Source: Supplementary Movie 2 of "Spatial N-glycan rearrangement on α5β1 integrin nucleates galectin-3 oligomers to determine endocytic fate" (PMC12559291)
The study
The authors examine how the conformation of the adhesion receptor α5β1 integrin (bent-closed, inactive, or extended, ligand-bound, active) relates to the glycan-binding protein galectin-3 (Gal3), and to uptake and transport in cells.

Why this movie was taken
It follows antibody 9EG7, which recognises the active β1 integrin conformation, together with Gal3 in living RPE-1 cells (human retinal pigment epithelium). A companion movie uses mAb13, an antibody to the inactive conformation. Cells were dipped in 200 nM Gal3-Cy3 for 2 min at 4 °C, then in 9EG7-ATTO488 at 4 °C, and imaged by lattice light sheet microscopy at 27 °C. Green should be 9EG7 and red Gal3 (red is inferred, not stated). Where tracking is overlaid, spheres mark detected 9EG7: green without Gal3, yellow with Gal3; co-tracking paths are yellow. Each 3D volume has 60 planes, acquired in 2.77 s. The printed clock (min:s) runs from 00:00 to 02:22 in the frames supplied. Scale bar 10 µm. Opening text covers part of the image.

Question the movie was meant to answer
How do the 9EG7 and Gal3 spots move over time, and to what extent, if at all, do they travel together?

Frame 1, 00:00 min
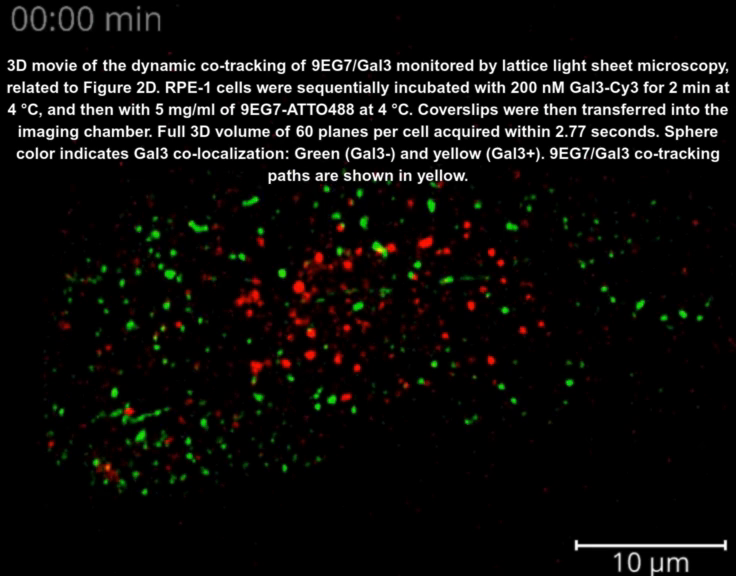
The RPE-1 cell grips its matrix through α5β1 integrin, which switches between a bent, inactive form and an extended, ligand-bound form; 9EG7 marks β1 in the active state. Integrins are continually internalised, sorted in endosomes and recycled or routed elsewhere. Gal3 binds β-galactoside-bearing glycans, including those on integrins, and can oligomerise; in other work it clusters glycoproteins with glycosphingolipids and drives clathrin-independent uptake. Labelling in the cold largely holds both probes at the surface, and warming to 27 °C lets trafficking proceed, so the test is whether active integrin and Gal3 share moving carriers.

At clock zero the two pools are mostly separate. Active β1 is scattered across the cell and its margins as small puncta, with some short rods and thin streaks near the lower-left edge that may be matrix adhesions or elongated carriers. Gal3 is concentrated in larger, brighter puncta over the cell's middle, probably endosomes filled during handling before the recording began, although surface clusters cannot be excluded. Only a few sites overlap, such as one elongated 9EG7 spot above the central Gal3 group, and in a projected volume even these could lie at different depths. Shared transport can only be judged once the spots move; no tracks are drawn yet.

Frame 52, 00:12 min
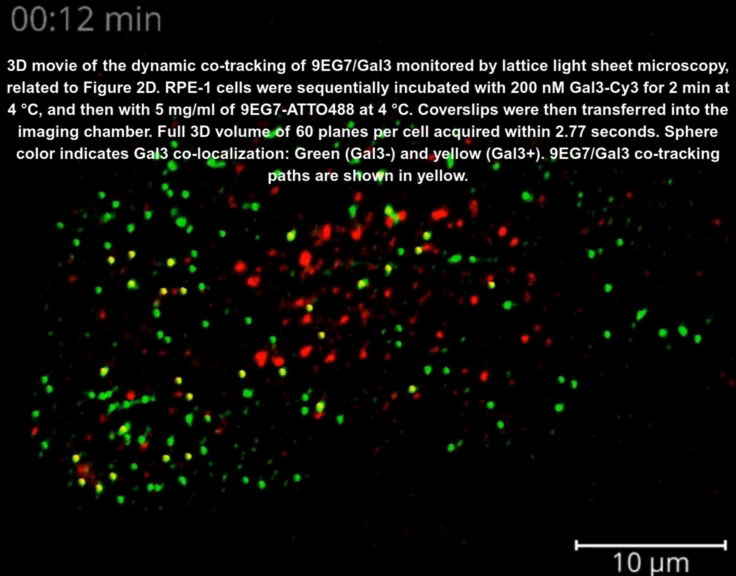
Active β1 integrin now resolves into two populations: most detected 9EG7 puncta carry no Gal3, while a substantial minority, about 30 of 110, are scored Gal3-positive. Those calls appear together at about 9 s because the detection overlay starts then, so they do not show sudden Gal3 recruitment. Nor do they overturn the impression of few true overlaps. About half of the positive spots have a distinct Gal3 punctum within roughly 0.7 µm, against about one in eight of the negative ones, but very few have one within 0.3 µm. The score therefore reports Gal3 nearby more often than Gal3 mixed with integrin, and these spots lie at left, lower left and through the middle. The large Gal3 puncta mostly remain without 9EG7, and the row at the far right stays Gal3-negative.

Gal3 is therefore probably bound to many glycoproteins besides active β1, with only part of the integrin pool near its sites. Most of the broad displacement is a changing viewpoint, and the puncta largely keep their local arrangement, so directed transport is not yet evident. With no co-tracking paths drawn, shared sites could be surface clusters, common carriers or unresolved neighbours.

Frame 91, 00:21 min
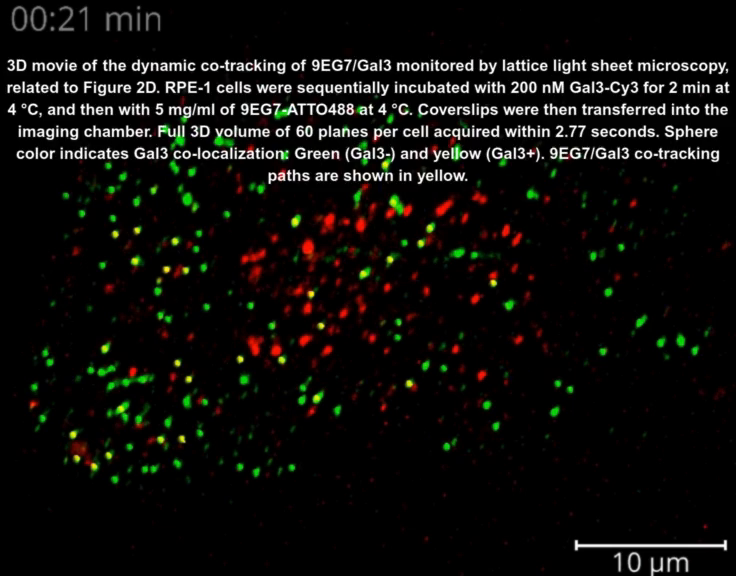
Active β1 integrin stays almost in place over these nine seconds, while some of the Gal3-rich compartments shift and reshape. Once the slow turn of the viewpoint is discounted, 9EG7 puncta keep their neighbours, including the streaks near the lower-left margin and the row at the far right. That stability fits surface-held integrin or tethered carriers better than fast microtubule transport.

In the central Gal3 group, the outer of two neighbouring compartments on its left side changes from a round punctum into an elongated, lobed body, while its partner stays separate alongside and only lengthens. This probably reflects an endosome tubulating, or smaller endosomes docking in a row with it; fusion cannot be claimed, because overlap in depth could look the same.

The Gal3-positive integrin sites persist, for example the pair flanking weak Gal3 signal at left, so the association outlasts several volumes. That makes chance crossings less likely, but a whole-track colour call could exaggerate its constancy. No co-tracking paths are drawn, so joint transport remains undemonstrated.

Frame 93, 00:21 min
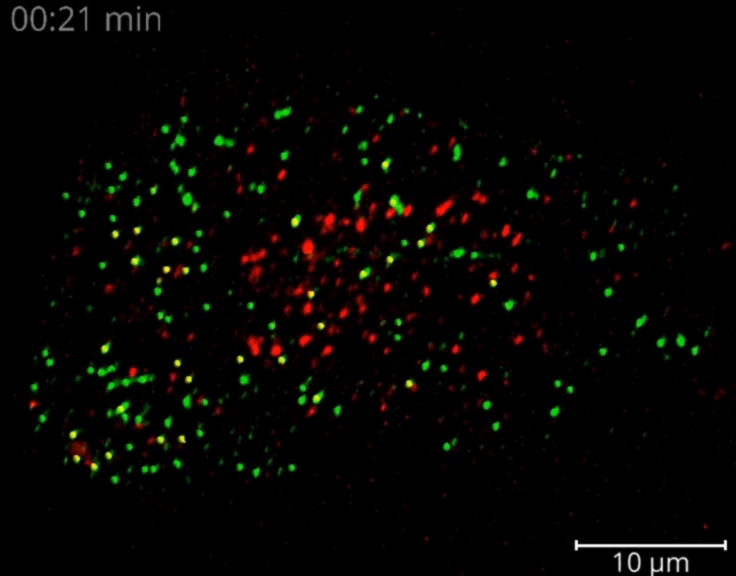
The cell has not changed, because the clock still reads 00:21 and the puncta sit in the same places, so nothing here can be read as movement or new recruitment. The opening text has cleared, however, and shows the previously hidden upper part of the cell, where active β1 integrin is plentiful as dots and a few short rods. Where a round detection is drawn there, nearly all are scored Gal3-negative, with one clear exception just above the central Gal3 group. Several of the rods and dots carry no clear detection and are best treated as unscored. Gal3 itself is sparser and mostly dimmer there.

This supports the view that only part of the active integrin pool lies near Gal3, and it suggests that sharing is uneven across the cell, being commoner toward the left, lower left and middle. Local differences in Gal3 binding or endosome position could explain that, though so could the detection threshold where Gal3 is weak. Joint transport remains untested.

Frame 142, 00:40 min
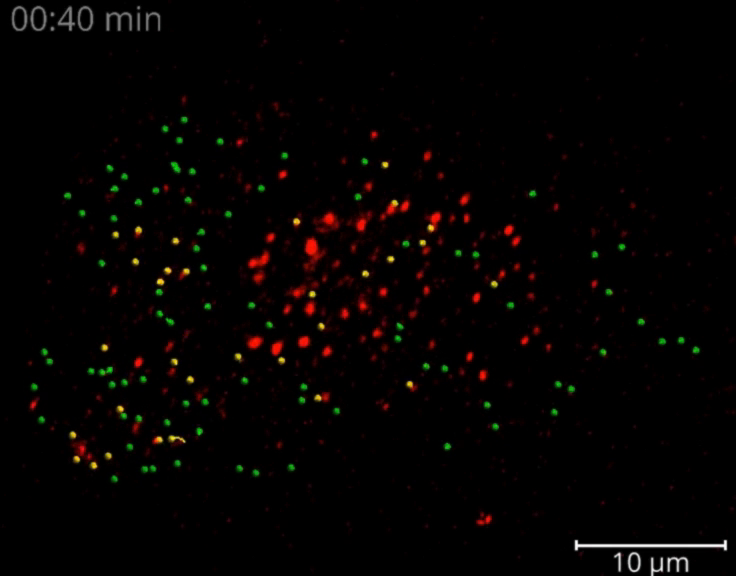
Active β1 integrin now makes its first clear move at a site scored Gal3-positive, but Gal3 does not visibly follow. At the lower left, one Gal3-positive 9EG7 spot shifts about 0.6–0.9 µm toward its neighbour and the cell margin, with a co-tracking path visible behind it from about 00:31. A weak Gal3 patch lies beside the spot at first and brightens at about 00:34, yet it stays near the start of the path while the integrin moves on. The short, directed step fits a carrier pulled along the cytoskeleton, though diffusion of a surface cluster remains possible; that Gal3 rides in it is the score's claim rather than something seen.

This carrier is the exception: most other spots, with or without Gal3, hold position, so the integrin pool still looks largely tethered. The raw 9EG7 signal is hidden from about 31 s, leaving only detections, so its loss is not integrin leaving.

Gal3 compartments are livelier, typically shifting about 0.14 µm in nine seconds against 0.05 µm for integrin. The lobed body at the left of the central group keeps bending, and its neighbour stays separate, which suggests a tubulated endosome or docked endosomes without further merging. The bright Gal3 cluster outside the cell appears only from about 00:34 and is probably free aggregate.

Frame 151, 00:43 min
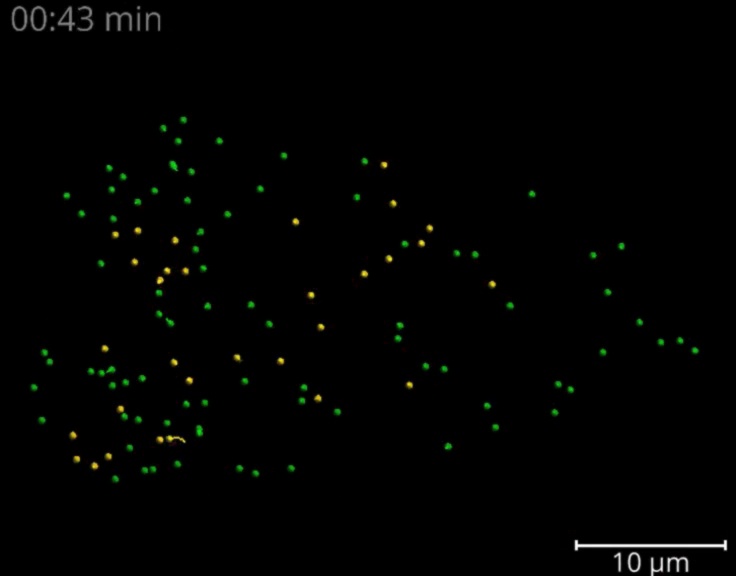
Active β1 integrin stays largely in place over these three seconds, while the Gal3-positive carrier at the lower left inches on. Its co-tracking path is now about 1 µm long and gently curved, and the carrier has closed slightly on its stationary Gal3-positive neighbour. That persistence leans toward transport along the cytoskeleton, but at this slow pace a drifting surface cluster is still possible.

Gal3 has not left its compartments: its raw signal is switched off everywhere at once, so shared sites now rest on the scoring alone. Roughly 30 of 110 detected 9EG7 spots are scored Gal3-positive, concentrated in the left half and middle, while the far-right spots are all negative. Gal3 sharing is therefore a substantial minority state for the detected integrin, and most shared sites are not visibly travelling.

A few Gal3-negative spots at left carry short tails, hinting that active integrin can also shift without detectable Gal3, though overlapping detections could mimic this.

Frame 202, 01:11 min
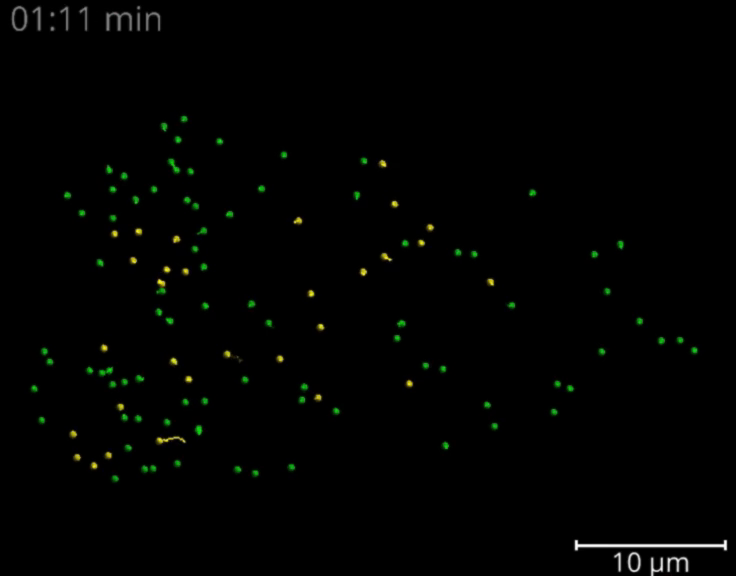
Active β1 integrin at sites scored Gal3-positive now moves in at least two places, but slowly. The lower-left carrier advances until about 01:02, roughly 1.1 µm from where it stood at 00:31, then hovers beside its Gal3-positive neighbour until at least 01:08. By 01:11 only one spot remains, at the neighbour's site, ending a path of about 1.7 µm, whose last third of a micrometre is added just as two detections become one. A run followed by a pause fits an endosome docking with another and perhaps fusing, though overlap or a lost detection would look the same.

A second Gal3-positive spot, near the middle, creeps about 0.7 µm toward the left margin over 28 s, trailing a faint path. That is roughly 25 nm/s, far below typical motor runs, so my lean toward cytoskeletal transport is weaker here: intermittent pulling, actin flow or confined drift could each explain it.

Elsewhere, most integrin spots only jitter in place, and those with and without Gal3 do so equally, by less than 0.1 µm between volumes. Gal3 association therefore does not by itself set integrin in motion, and movement involves few of the shared sites.

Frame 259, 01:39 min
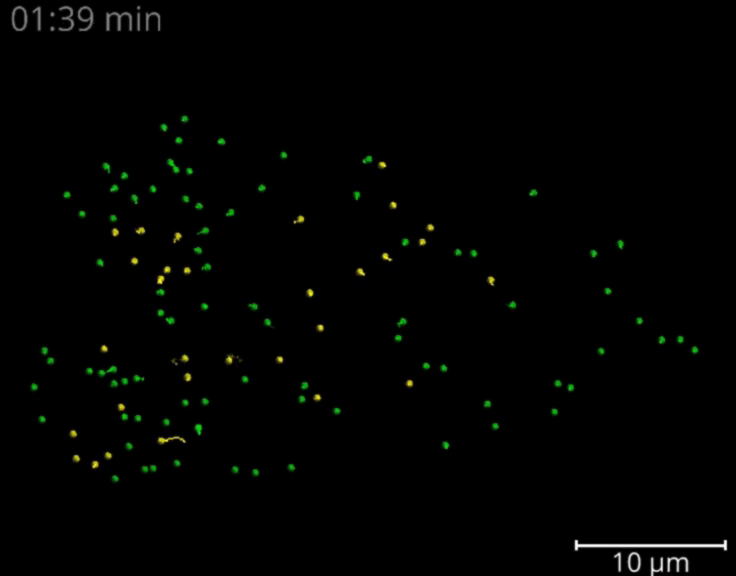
Active β1 integrin moves at a third site scored Gal3-positive, again in a short step. Left of the middle, this spot barely moves until about 01:20, shifts inward away from the left margin, mostly by 01:29, then stalls, covering roughly 0.7 µm and leaving a faint co-tracking path. With the raw Gal3 signal hidden, only the score says that Gal3 travels with it. Move-and-pause behaviour probably reflects brief pulling on a tethered carrier. A surface cluster hopping between confinement zones could look similar, but uniform cell drift could not, because neighbours stay put.

The earlier middle spot reverses: it swings back by about 0.4 µm by 01:23, then out again by 01:39, so its creep looks like confined wandering and not sustained transport. The lower-left carrier holds its place, and its former neighbour has not reappeared, consistent with stable docking or fusion but not proving it.

Most other sites, with or without Gal3, only jitter. No clear gain or loss of Gal3 is scored, though whole-track classification could hide exchange. Movement at shared sites remains infrequent and short-ranged.

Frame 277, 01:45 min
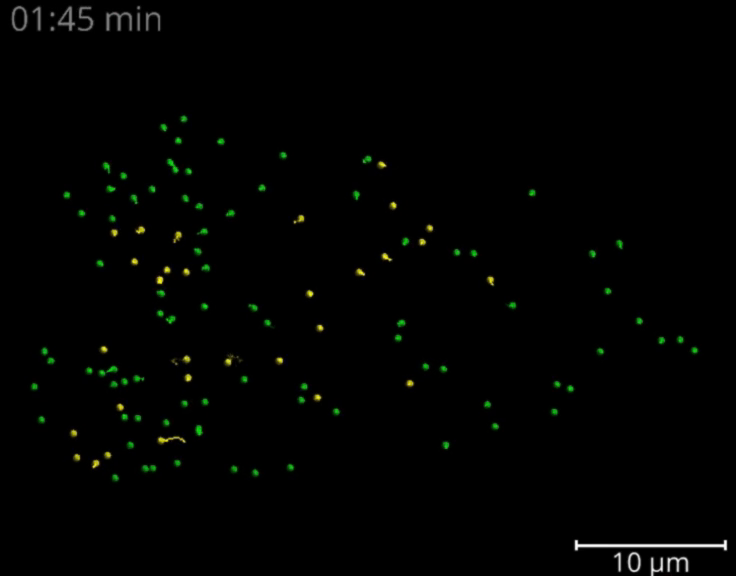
Active β1 integrin stays essentially in place over these six seconds, whether or not it is scored with Gal3, and no new run begins. The lower-left carrier remains at the end of its path. The carrier left of the middle, which made the inward step, and the wandering middle spot shift by only about 0.12 and 0.15 µm. That is too little to call transport, yet it exceeds the 0.04 µm typical of other spots, so both seem held more loosely than their neighbours. The pause after each displacement is therefore continuing, as expected for loosely tethered carriers or surface clusters that are confined, and the frames still cannot separate these.

One Gal3-negative integrin spot near the upper left slips about 0.2 µm toward the margin while its neighbours hold still, the largest shift of all here. It is too small a step to call transport, but it is a reminder that local mobility does not require detectable Gal3. No site changes its Gal3 score, but with raw Gal3 hidden and scoring possibly fixed for a whole track, that does not show the sharing is stable.

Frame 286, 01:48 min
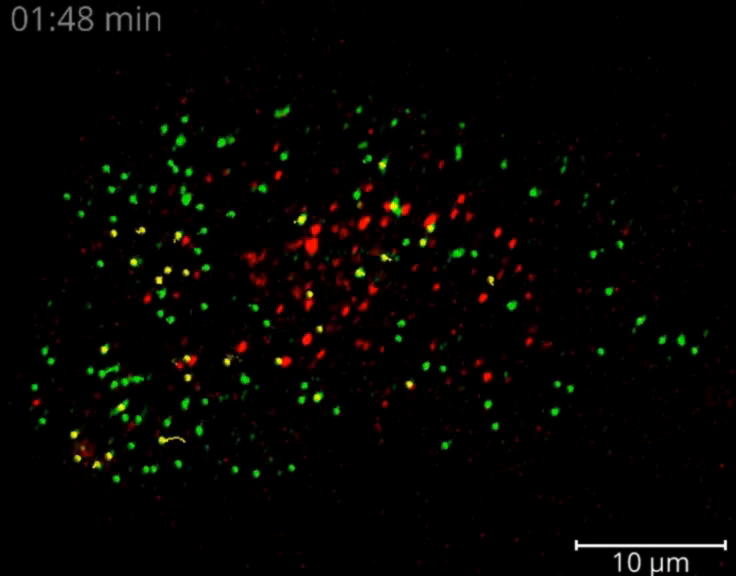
Active β1 integrin and Gal3 remain two largely separate pools. The raw signals are switched back on here, so their sudden return is not recruitment, and tracked spots barely shift over these three seconds. The large Gal3 puncta still crowd the cell's middle and mostly lack 9EG7, as expected if they are endosomes filled mainly with other Gal3-bound glycoproteins. Integrin rods and streaks also persist at the upper edge and lower left, supporting tethering or matrix adhesion.

The raw signal qualifies the scored sites. Several Gal3-positive spots lie against a bright Gal3 punctum, sometimes about 0.5 µm off centre, which could mean separate domains of one endosome, docked carriers or mere neighbours. The carrier that stepped inward left of the middle has such a punctum beside it, whereas the lower-left carrier and the creeping middle spot show little Gal3 around them. Their joint movement is therefore less secure than their paths imply, though the spheres could hide weak Gal3 beneath.

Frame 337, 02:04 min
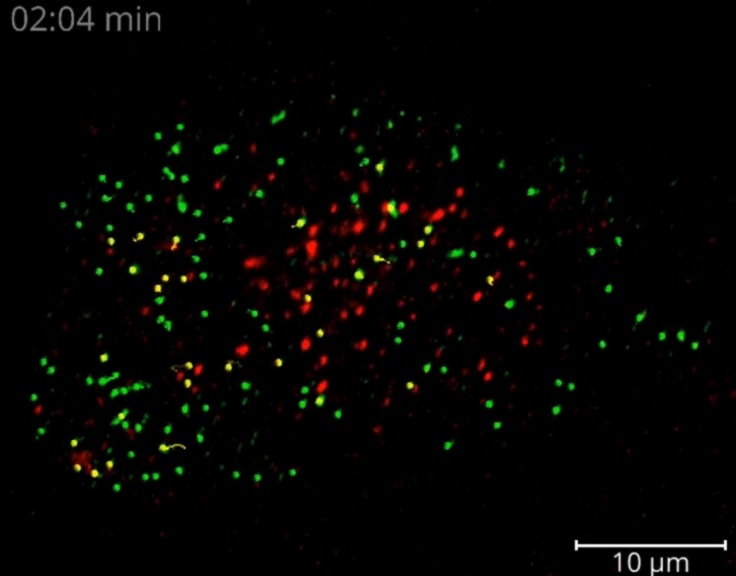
Gal3 now travels without the integrin it sat beside. The bright Gal3 punctum flanking a Gal3-positive 9EG7 spot below the central group leaves from about 01:51 and steps obliquely away from the cell's left side and toward its lower edge, covering nearly 3 µm by 02:04, roughly 0.2 µm/s. The integrin spot stays put, as do its neighbours. On the way the Gal3 punctum passes within about 0.5 µm of a Gal3-negative integrin spot and reaches about 0.9 µm from a Gal3-positive one, and neither follows it. Run length and speed fit an endosome pulled along microtubules, which probably was only docked with or passing that site. The integrin spot nevertheless keeps its positive score, direct evidence that scoring can miss separation.

Gal3 beside the inward-stepping carrier also eases away to about 0.7 µm, weakening the case that the two share one compartment. By contrast, a Gal3-positive spot within the central group steps about 0.4 µm leftward, mostly after 02:00, extending its co-tracking path, although no distinct Gal3 punctum is seen riding with it. Most active β1 remains tethered, with about 2% of spots shifting more than 0.4 µm over this interval, against roughly a quarter of the Gal3 puncta that could be followed, so Gal3 compartments are the more mobile partner here.

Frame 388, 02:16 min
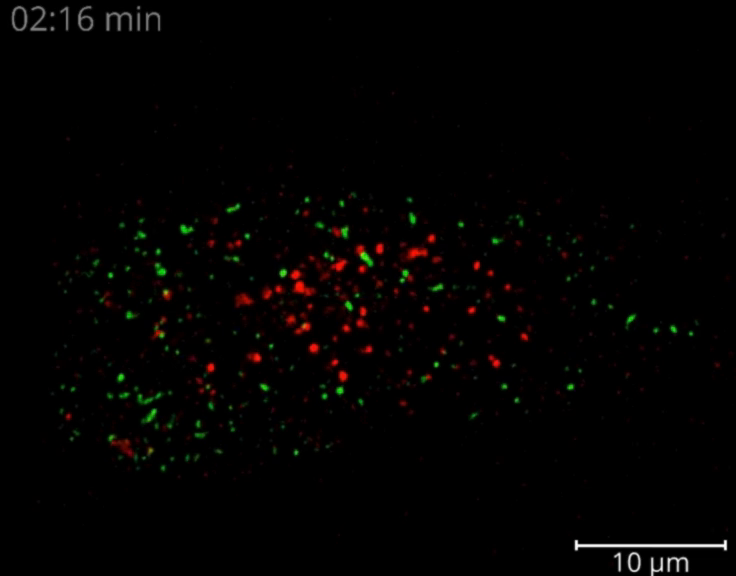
Active β1 integrin shares real sites with Gal3, but fewer, or less closely, than the scoring suggested. The spheres disappear together at about 02:13, so the sudden dimming of integrin spots is neither uptake nor release. Beneath them, only about a quarter of the Gal3-positive calls have a Gal3 punctum within 0.3 µm and about half within 0.7 µm; for Gal3-negative calls these fractions are about 1% and 10%. The score therefore picks out integrin near Gal3, but most such sites look like neighbours or adjoining domains and not fully mixed carriers. One rod within the central group is mainly 9EG7, with Gal3 about 1 µm away, while the rod at the group's upper edge has Gal3 against one end. The lower-left carrier is a short 9EG7 rod with no clear Gal3. The inward-stepping carrier has Gal3 beside it but little visible 9EG7, weakening it further as a joint-transport example.

A few small sites, at left, near the lower-left margin and low in the central group, contain both signals and remain mixed as the view tilts. That favours true proximity in depth, probably a shared endosome or surface cluster.

The Gal3 punctum that ran toward the lower edge appears to have paused about 1 µm from another integrin spot, as endosomes do between runs. Integrin streaks persist, and the tilt hides any small movement.

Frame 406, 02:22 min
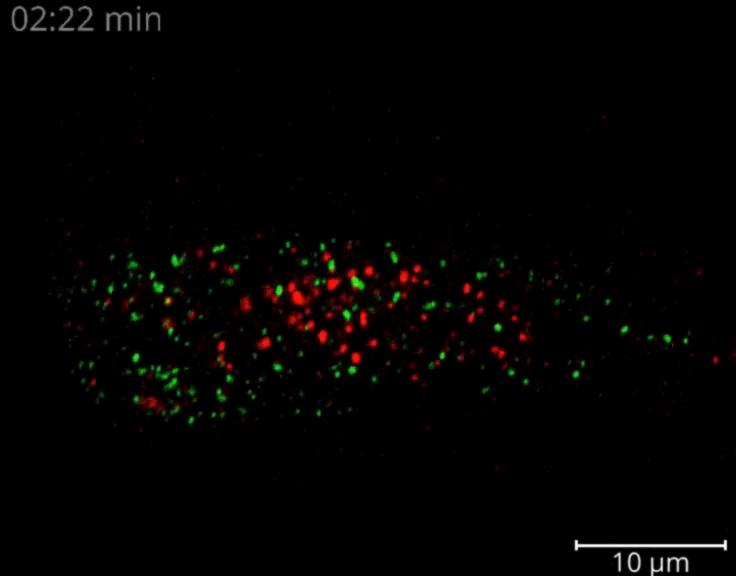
Active β1 integrin and Gal3 end the recording as neighbouring but largely distinct pools. Neither visibly redistributes over these six seconds, since the steep tilt of the view accounts for most of the displacement. The strongest shared site, at left of the middle, overlaps more fully by 02:19 and stays mixed at 02:22. Persistence from changing angles supports one small endosome or surface cluster holding both molecules, although the tilt may have helped align them. The integrin rod at the upper edge of the central group likewise keeps Gal3 against one end, which suggests contact in depth without full mixing.

The lower rod in the central group still looks mainly 9EG7, with Gal3 puncta nearby. The Gal3 punctum that ran toward the lower edge remains near its integrin neighbour without merging, so proximity there has not become co-packaging.

Overall, a minority of active integrin sits near Gal3, and only a few such sites make short, intermittent steps; no Gal3 punctum was seen moving in step with one. Most integrin is probably tethered, while Gal3 compartments move more independently, presumably carrying other glycoproteins. Two minutes cannot exclude slower shared transport.

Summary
RPE-1 cells hold their matrix through α5β1 integrin, while Gal3 binds glycans on integrins and other glycoproteins. Cold labelling places both probes mainly at the surface, and warming permits trafficking. At 00:00 Gal3 already fills bright central puncta, probably endosomes, while active β1 is scattered as dots, rods and streaks. From about 00:09, a little over a quarter of detected 9EG7 spots are scored Gal3-positive, mostly at left and middle. Most integrin then only jitters, by less than 0.1 µm between volumes with or without Gal3, as expected for tethered carriers, surface clusters or adhesions. A few Gal3-positive spots make short, intermittent moves: one at the lower left covers a little over 1 µm by about 01:02 and is no longer separable from its neighbour by 01:11, another wanders about 0.7 µm out by 01:11 and partly back, and a third steps about 0.7 µm at about 01:20–01:32. From 01:51 to 02:04 a Gal3 punctum runs nearly 3 µm, leaving its integrin neighbour behind. By 02:22 the two pools remain largely distinct, with a few mixed sites.

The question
Partly answered. Active β1 spots mostly stay in place, while Gal3 compartments are more mobile (01:48–02:04). Scored sharing is a minority state (00:21, 01:11), and only a few sites have co-tracking paths. Even these are uncertain: at the lower left the weak Gal3 stays near the start of the path while integrin moves on (00:34–00:40), and no Gal3 punctum is seen riding with a stepping integrin spot. When the overlay clears at 02:13, only about a quarter of Gal3-positive calls have a Gal3 punctum within 0.3 µm. The score still carries information, since almost no negative call does. Across all visible 9EG7 spots, close overlap in projection is near the level expected by chance at most times checked, so any true shared pool is small or weakly labelled. The separation at 01:51–02:04 shows that a positive score can outlast contact. The mixed site left of the middle, at 02:16–02:22, is the best evidence for close association, but not for transport. In the companion movie of inactive integrin, about half the detected spots are scored Gal3-positive and many, with or without Gal3, move farther, so little sharing and little motion are not built into the method. With one cell each and different labelling density, that contrast is only suggestive.

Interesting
First, a broad, diffuse Gal3 patch persists near the lower-left margin, bordered by several Gal3-positive integrin spots (00:21, 01:48; patch still present at 02:22). It could be a surface lattice, an uptake site or a stuck aggregate. In other work on RPE-1 cells, Gal3 and α5β1 colocalise in surface clusters of variable size and shape, and galectins can either retain integrin in lattices or drive its uptake [PMC11430376]. I am confident the patch persists, but unsure what it is. An acid or lactose wash, a membrane marker and a glycan-binding-deficient Gal3 would help distinguish these.

Second, Gal3-positive integrin is absent from the far-right row, although active integrin is present there (01:11). This could reflect regional glycosylation or uptake, or simply scarce Gal3. I am moderately sure of the pattern in this cell, but the row holds only about nine spots. Mapping more cells against polarity markers and randomised spot positions would test it.

Third, a Gal3 compartment leaves an integrin site at about 0.2 µm/s (01:51–02:04), passes another without carrying it off, and later pauses near a third. This could be endosome sorting or passing contact. I am fairly sure of the run, but not of any exchange. Rab5/Rab11 markers, nocodazole and faster imaging would test this.

